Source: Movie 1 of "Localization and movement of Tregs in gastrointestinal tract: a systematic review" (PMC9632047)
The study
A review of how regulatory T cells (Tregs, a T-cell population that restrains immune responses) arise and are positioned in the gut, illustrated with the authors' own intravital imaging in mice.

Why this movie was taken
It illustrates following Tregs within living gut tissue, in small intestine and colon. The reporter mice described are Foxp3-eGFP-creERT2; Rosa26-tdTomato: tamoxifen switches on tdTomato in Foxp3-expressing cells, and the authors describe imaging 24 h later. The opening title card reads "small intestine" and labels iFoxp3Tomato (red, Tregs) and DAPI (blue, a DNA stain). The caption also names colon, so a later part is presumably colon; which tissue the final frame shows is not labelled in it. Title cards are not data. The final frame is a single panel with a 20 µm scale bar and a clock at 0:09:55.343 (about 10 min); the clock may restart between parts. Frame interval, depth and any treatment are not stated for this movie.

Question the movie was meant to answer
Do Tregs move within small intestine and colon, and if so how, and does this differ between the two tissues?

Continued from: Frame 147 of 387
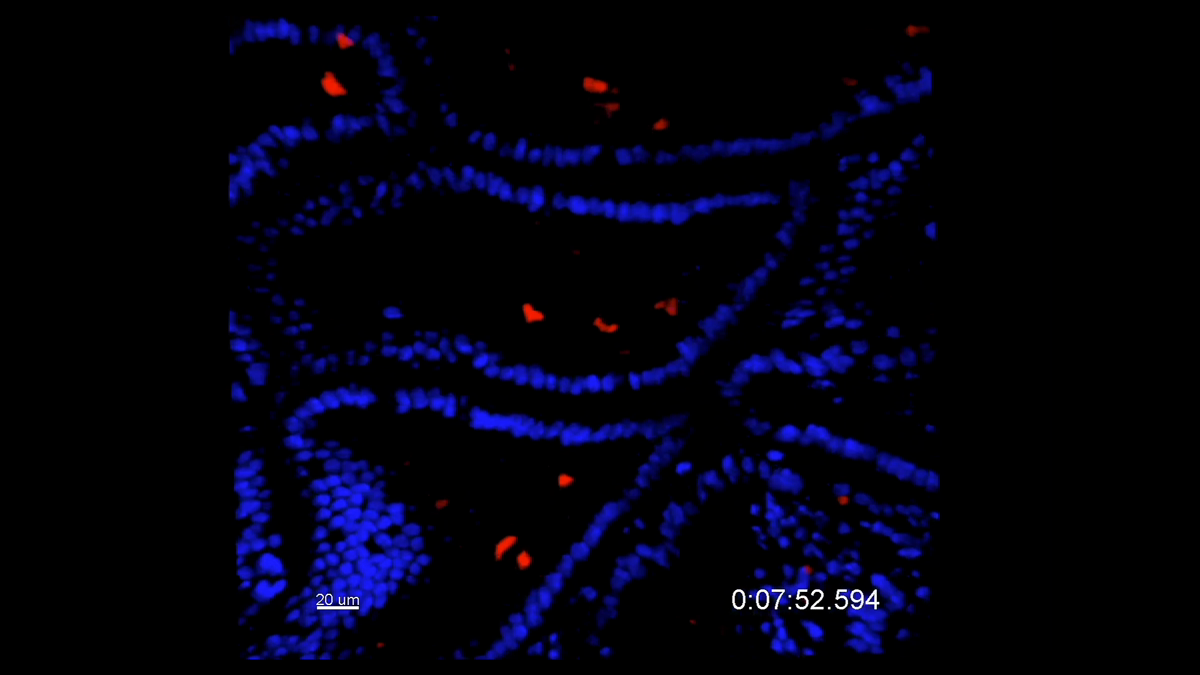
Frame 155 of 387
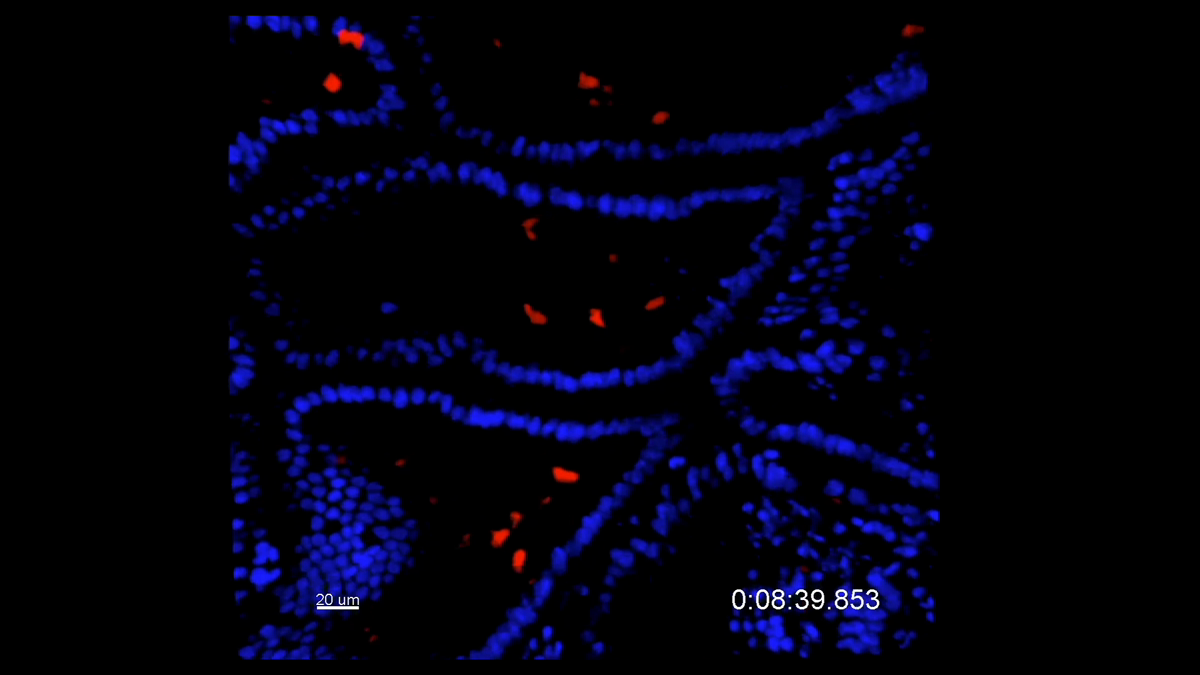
The Tregs mostly reshape within their local neighbourhoods over these 47 s, with little net travel. In the lower villus, the compact Treg lengthens from about 8 to 14 µm while its centre shifts only about 3 µm. This stretch builds through changes in focus, so it probably reflects actin-driven protrusion before a step or while probing a neighbour. In the top-left villus, a Treg similarly spreads along the epithelial row as its companion rounds up.

The small body above the lower villus's pair returns near the same place at 7:58, vanishes, then returns again. It had therefore left focus rather than merging, and it may be a third Treg or a process. The pair draws slightly apart, by about 3 µm.

In the middle villus, one Treg near the villus's lower epithelium moves about 5 µm inward beyond tissue drift, near 6 µm/min, while its neighbours mostly drift. A dim Treg near the upper epithelium, out of view at the start, returns within seconds close to where it had been and stays, so depth motion explains it better than arrival. The Treg near the epithelial patch repeatedly disappears and returns with other dim objects, again favouring depth motion over departure.

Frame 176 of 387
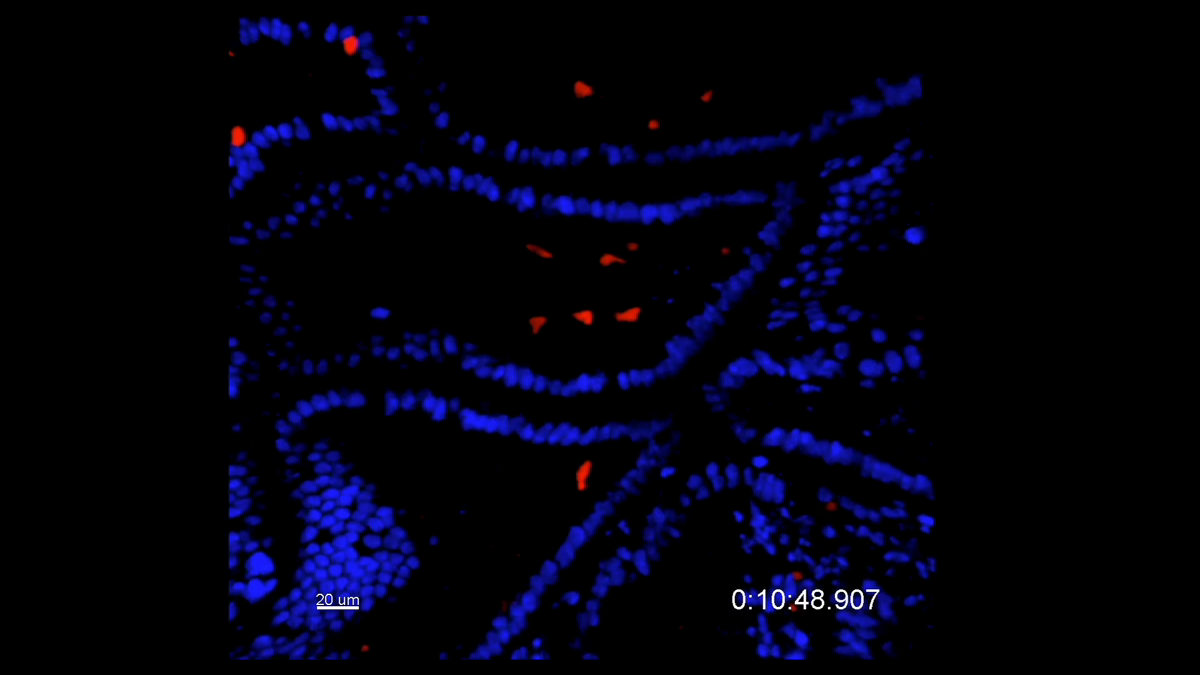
The Treg nearest the epithelium in the lower villus steps first and then turns on the spot. Stretched at the start, it advances along its long axis by about 10 µm relative to nearby tissue by 9:41, a true crawl at near 10 µm/min. It then broadens, puts out several processes, and by 10:30 is elongated roughly at right angles, with only a couple of micrometres of further travel. Competing actin protrusions at the end of a run, with the old front losing its dominance, would explain this stop and turn. Its three smaller neighbours fade almost together after 10:05. With the epithelial nuclei also changing, they probably left the plane; joint departure is less likely.

In the middle villus, the dim Treg noted near the upper epithelium stretches and moves about 8 µm inward relative to tissue, mostly after 9:41. Two deeper Tregs each draw about 7 µm closer to a neighbour that mainly drifts with the tissue. A shared attractant is possible, but chance wandering fits too.

In the top-left villus, one Treg rounds up but remains over the epithelial row, while its companion fades as a separate Treg appears farther along.

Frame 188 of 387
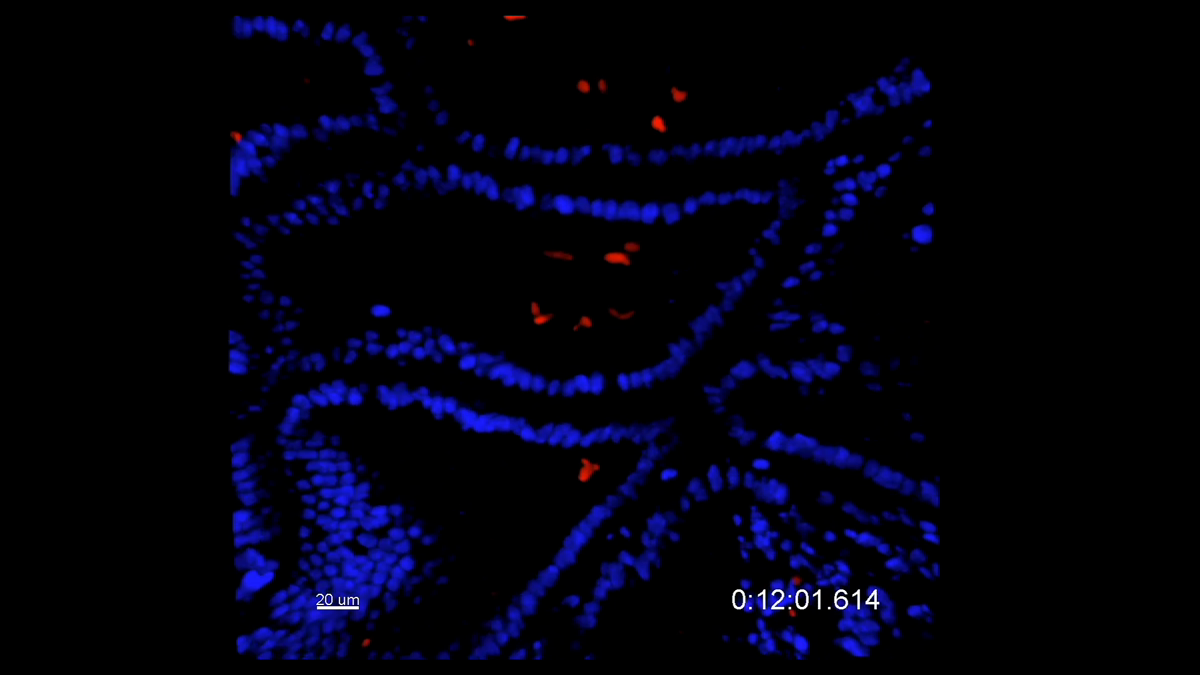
Several Tregs crawl at ordinary speed while the one nearest the epithelium in the lower villus probes without leaving. That cell, last seen stretched out, shortens and then sends out several short processes while its centre moves only about 3 µm. This fits competing actin protrusions with no front yet dominant, so its earlier turn did not commit it to a lasting run. Its three smaller neighbours have not returned, leaving their fate open.

In the top villus, one Treg advances steadily by about 13 µm (roughly 10 µm/min), halving its distance to a nearly stationary neighbour. In the middle villus, another slides about 9 µm along its long axis toward a pair. Nearby nuclei barely shift, so both truly crawl, but whether partners attract them remains unknown.

A second body beside another top-villus Treg appears, vanishes and returns, so it is probably an entry into the plane, not division. In the top-left villus, the Treg over the epithelial row flickers before disappearing, again favouring focal loss. The thinning of two middle-villus Tregs, as the epithelial pattern shifts, may be partly focal too.

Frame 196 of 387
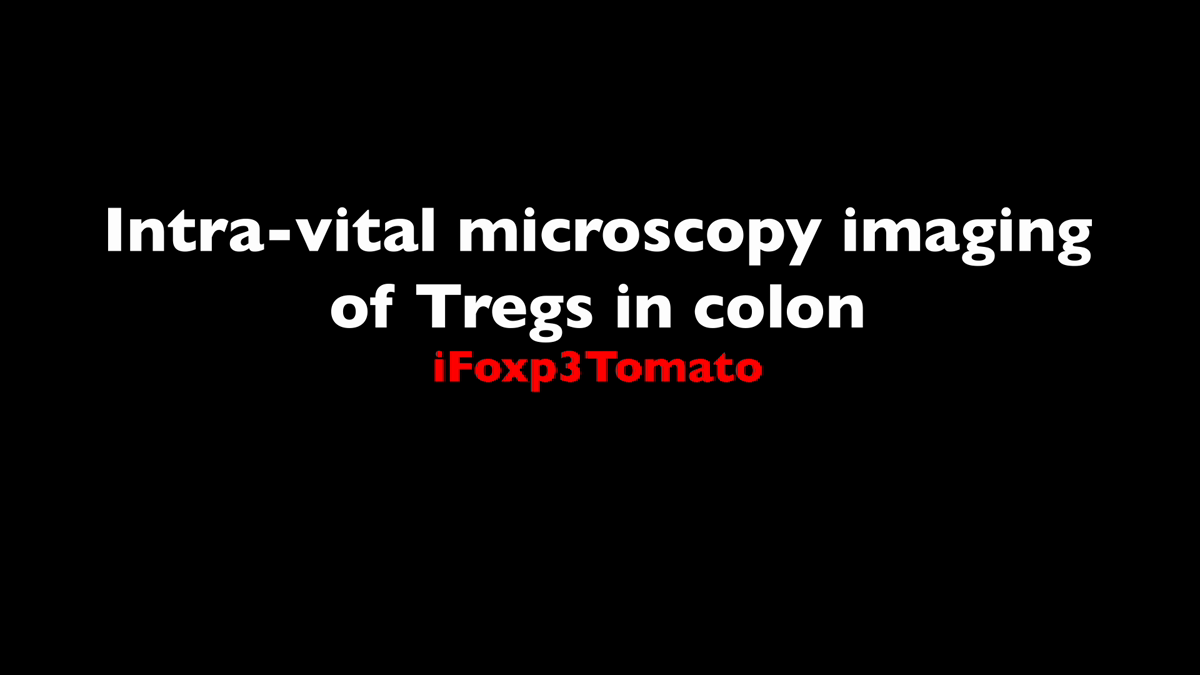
Tregs in the colon work in a different setting, and this card opens that part without showing any cells. From other work, the colon has no villi: its lamina propria fills narrow spaces between crypts, and many of its Tregs express RORγt and depend on microbial signals, whereas food antigens contribute more to inducing Tregs in the small intestine. Colonic Tregs may therefore be channelled around crypts or held near microbiota-sampling cells, but that is only a prediction.

The small-intestinal part leaves a picture of intermittent local crawling: some Tregs moved at about 6-10 µm/min, others reshaped in place, and apparent contacts formed and broke within minutes. Those speeds come from selected cells in one plane, so they are not a population average.

The card lists only iFoxp3Tomato. If DAPI is absent, the epithelium can no longer serve as a reference, making crawling harder to separate from gut-wall motion and the two tissues harder to compare.

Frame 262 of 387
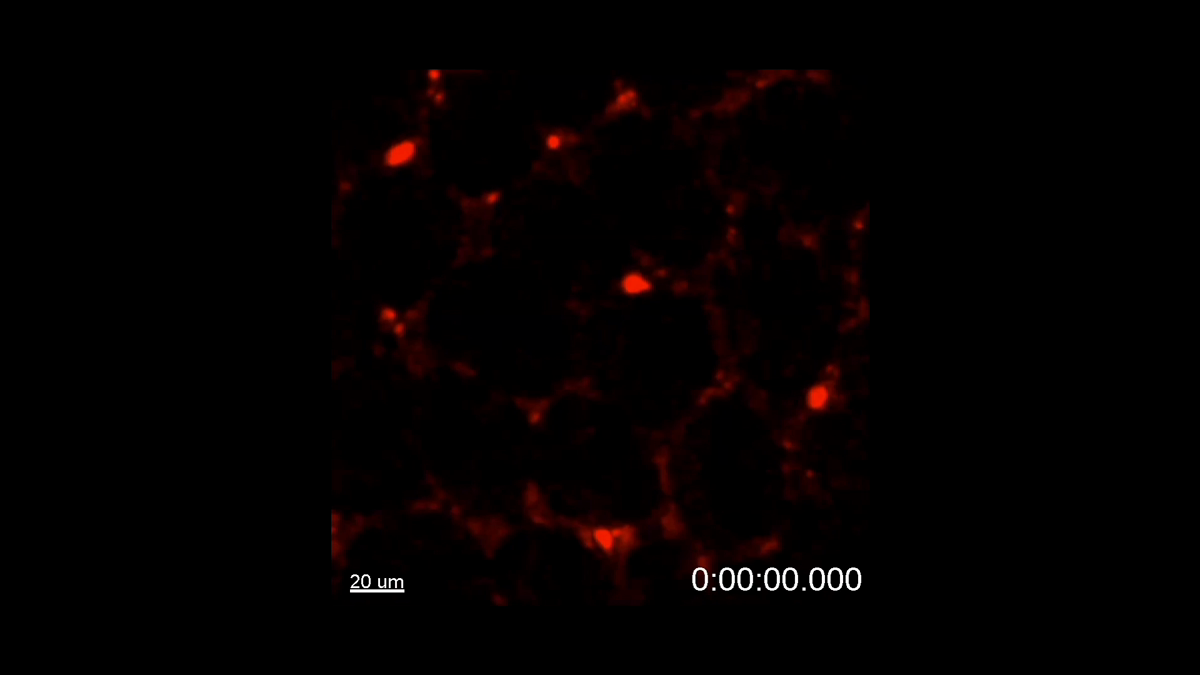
Colonic Tregs sit in the thin sleeves of lamina propria between crypts, as predicted from the tissue's architecture. Faint signal forms a mesh around dark, rounded areas about 40-50 µm across, almost certainly crypts whose epithelium is unlabelled. Four large, strongly tdTomato-positive bodies and a few smaller ones lie in this mesh, several where neighbouring crypts meet and the stroma widens. With so little stroma between crypts, a Treg here is probably never far from epithelium, and its routes would be limited to a branching set of corridors.

Three of the large bodies are compact ovals roughly 10-12 µm long, without the drawn-out shapes seen in some villus Tregs; the lowest is a dense core with small bright spots beside it. They are also well separated, so Treg-Treg contacts may be rarer, though one plane cannot establish density. The dim, granular mesh is probably autofluorescent phagocytes and stroma, perhaps with out-of-focus Tregs. DAPI is not visible, but contrary to my earlier worry, this mesh can serve as a tissue reference. The clock has restarted at zero, so motility is still unknown.

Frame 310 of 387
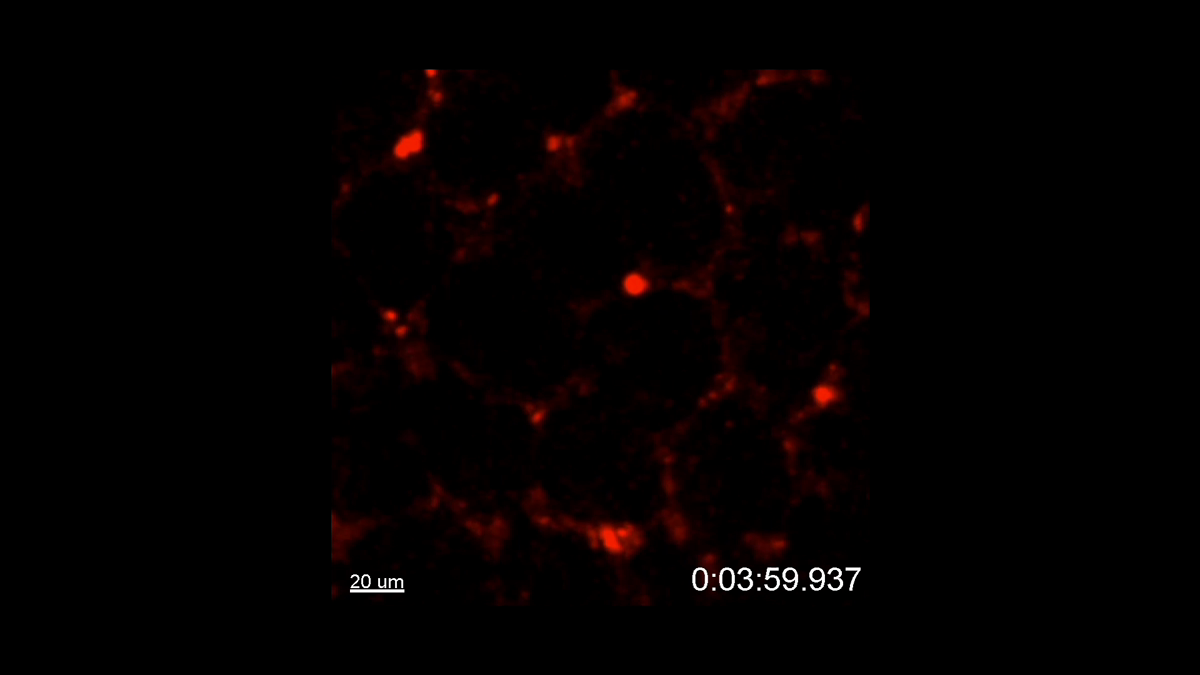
Colonic Tregs are largely holding their posts over these four minutes, reshaping in place more than travelling. The stromal mesh around the crypts shifts by only about 1-2 µm, so the tissue is far steadier than in the villi and carriage is a small concern.

The Treg in the central corridor retracts a short point and becomes round, its centre moving less than 2 µm, and the one at the right-hand crypt border shifts about 2-3 µm as its outline changes. The clearest mover, the oblong Treg at upper left, first slips back about 2 µm, then from about 1:40 turns round and travels some 6 µm the other way along its corridor in two minutes. That is near 3 µm/min, well below the 6-10 µm/min of the fastest villus Tregs. The lowest Treg keeps its dense oblong body; the small bright spots beside it vary, and are more likely granules of a neighbouring cell than lobes of a spreading Treg.

Tight stroma, adhesion or lasting contact with unlabelled antigen-presenting cells could all hold them; with so few cells, imaging stress or a tissue difference remain possible too. The paired puncta at the left barely change, fitting phagocyte granules better than crawling Tregs.

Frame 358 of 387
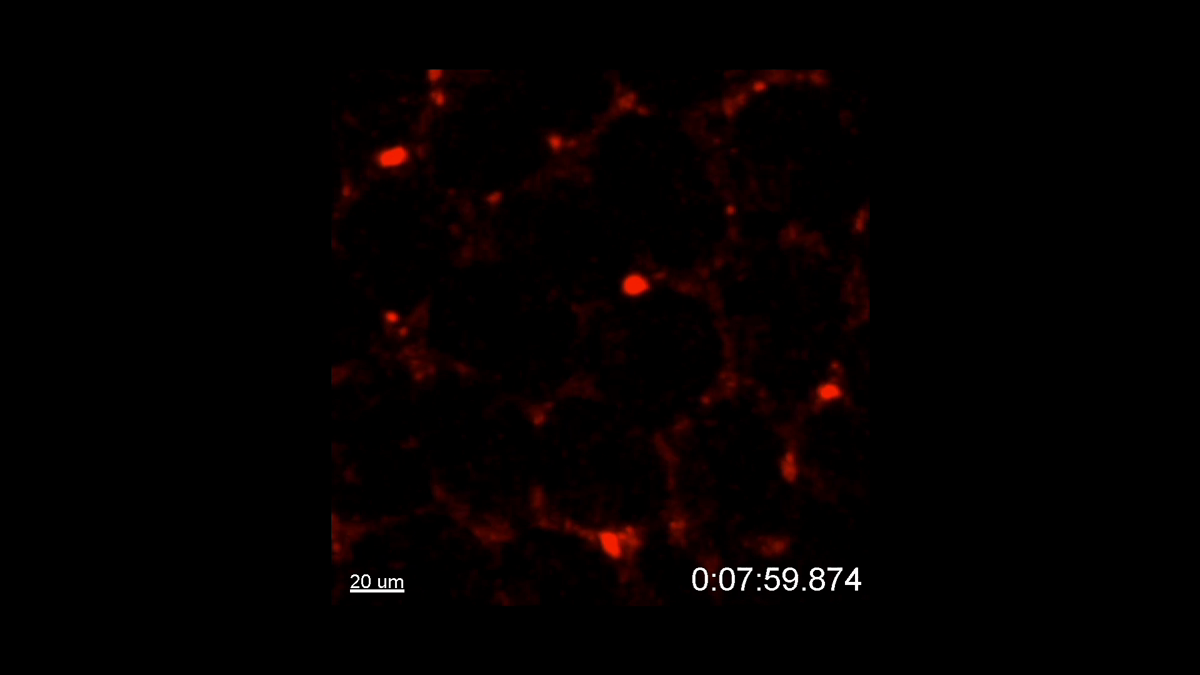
Colonic Tregs remain mostly local, but staying local does not mean inactive. The upper-left Treg reverses: from about 4:00 it backtracks along the same stromal corridor, passes the place it occupied at the start, and by 7:00 has covered about 9 µm at roughly 3 µm/min before turning again. Such back-and-forth travel fits actin-driven crawling that explores a short stretch of a narrow space, with no net search direction. The central Treg barely moves its centre, yet intermittently extends a short point along its corridor and draws it back, probably probing without committing to a step.

Between two right-hand crypts, a faint signal strengthens from about 4:40 into an elongated body roughly 10 µm long, is brightest around 6:20-7:20, and begins to weaken by 8:00. Because the nearby mesh and other Tregs do not brighten together, a Treg crawling up or down alongside the crypts is more likely than a whole-tissue focal shift; one plane would miss such travel, so it may underestimate colonic motility.

The lowest Treg stays one dense oblong body, with no sign of division, while the spots beside it come and go.

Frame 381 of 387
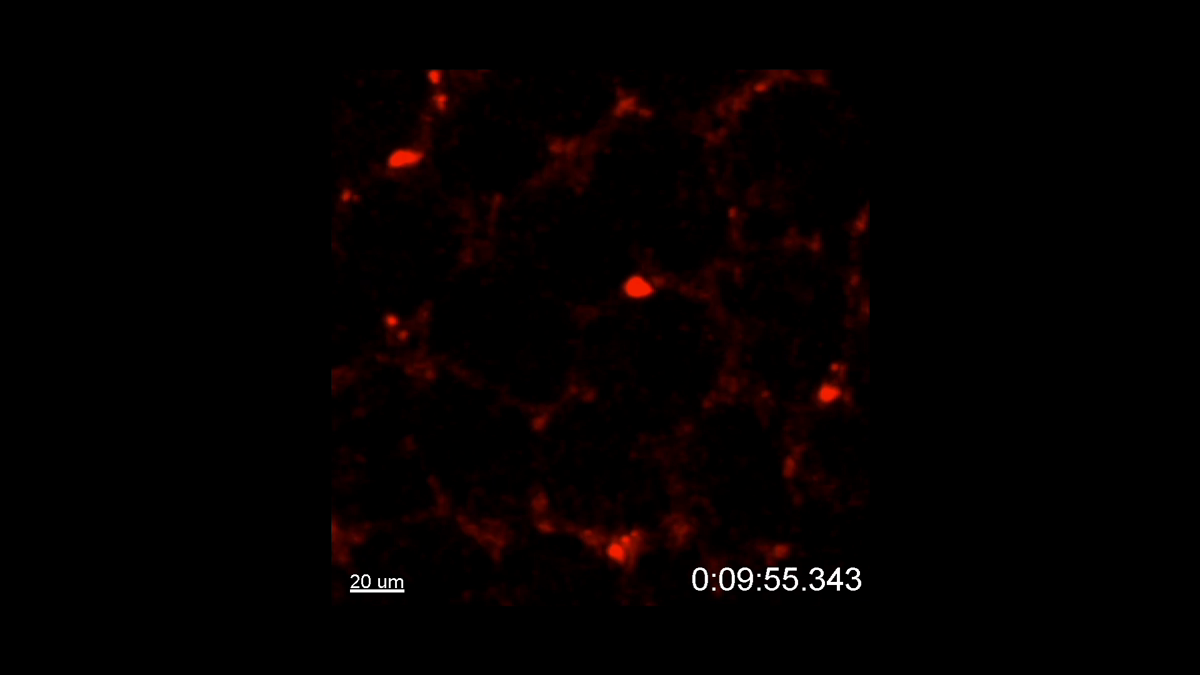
Colonic Tregs finish much as they began, holding local positions while one shuttles over a short range. The upper-left Treg heads back along its stromal corridor, gaining about 3 µm beyond tissue drift, mostly in the first minute, then nearly stops with a tapered end, about 12 µm long. It ends within about 2 µm of where it stood at time zero, so some ten minutes of slow crawling brought almost no net travel. The central Treg remains within about 1 µm, only pointing one side along its corridor, and the right-hand border Treg reshapes in place.

The body that appeared between the two right-hand crypts thins and fades over two minutes. The other bright Tregs and the mesh around it stay nearly level meanwhile, so this slow rise and fall fits a Treg passing through the plane, though a small local tilt cannot be excluded.

In this field, colonic Tregs travelled less than the fastest villus Tregs. Narrow stroma or lasting contacts with unlabelled cells could explain this, but a few cells in one plane cannot establish a general tissue difference.

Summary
Tregs restrain other immune cells partly through short-range signals and contact, so where they crawl and pause probably shapes which cells they can control. In the small intestine, tdTomato-labelled Tregs occupied villus lamina propria beneath DAPI-marked epithelium. Within the first two minutes some crawled at about 8 µm/min while others reshaped in place. By 4:02 a lower-villus cluster had parted into two separate cells, which met again at 5:45 and stood clear of each other from 7:16. Gut-wall movement sometimes carried everything several micrometres in seconds. Later, selected Tregs still crawled at about 6-11 µm/min, including around 6:08-7:52 and 8:40-12:01, while others turned or probed without leaving.

In the colon, the clock restarted and sparse, compact Tregs lay in stroma between crypts. Over 9:55, the upper-left Treg shuttled back and forth along its corridor at about 3 µm/min, over a range of about 9 µm, and ended close to where it began; the central one probed but barely moved. Actin-driven protrusion and rear contraction probably underlie these shape changes, though neither was labelled.

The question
The movie answers partly. Tregs do move in both tissues, intermittently and locally. Small-intestinal Tregs crawled, stretched, turned and met neighbours (frames 69-87, 89-116, 130-147 and 155-188), with displacements exceeding or opposing nearby epithelial drift. Colonic Tregs mostly held position, and the clearest mover gained almost no net distance (frames 262-381). The colonic cells followed here travelled less than the fastest villus Tregs, but this does not establish a tissue difference. Each tissue has one field, few traceable cells and visibly one plane, and the most mobile villus cells were picked out. In the villi, a drop in detected signal near two minutes hid many dim Tregs, and the visible labelled area kept shrinking while DAPI stayed nearly level. Bleaching, depth drift or departure could explain this, so the later villus tracks come from a bright minority. Gut-wall motion and unstated imaging depth also limit comparison. The movie does not show what guides or holds them.

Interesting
1. Two lower-villus Tregs parted, met again about 1 min 45 s later, and separated once more after roughly half a minute to a minute and a half (frames 109-141). They may share a niche or an unlabelled antigen-presenting cell. I am fairly sure of the approach, but unsure of true contact. Volumetric imaging with a CD11c reporter, compared with randomised tracks, would test this.

2. Colonic Tregs kept to small territories (frames 262-381): the central one stayed within about two micrometres while extending and withdrawing a point, and the upper-left one reversed three times along one corridor. They may be held by adhesion or antigen recognition, or confined by stroma. I am confident that they stayed, but not why. A calcium reporter, or blockade of MHC class II or integrins during imaging, could separate these.

3. One Treg stayed over a neighbouring villus's epithelial row for minutes (frames 89-116), then flickered and was lost. It could be beneath or within the epithelium, perhaps monitoring intraepithelial lymphocytes. I am confident of the overlap only. Three-dimensional imaging with basement-membrane and E-cadherin labels would locate it.

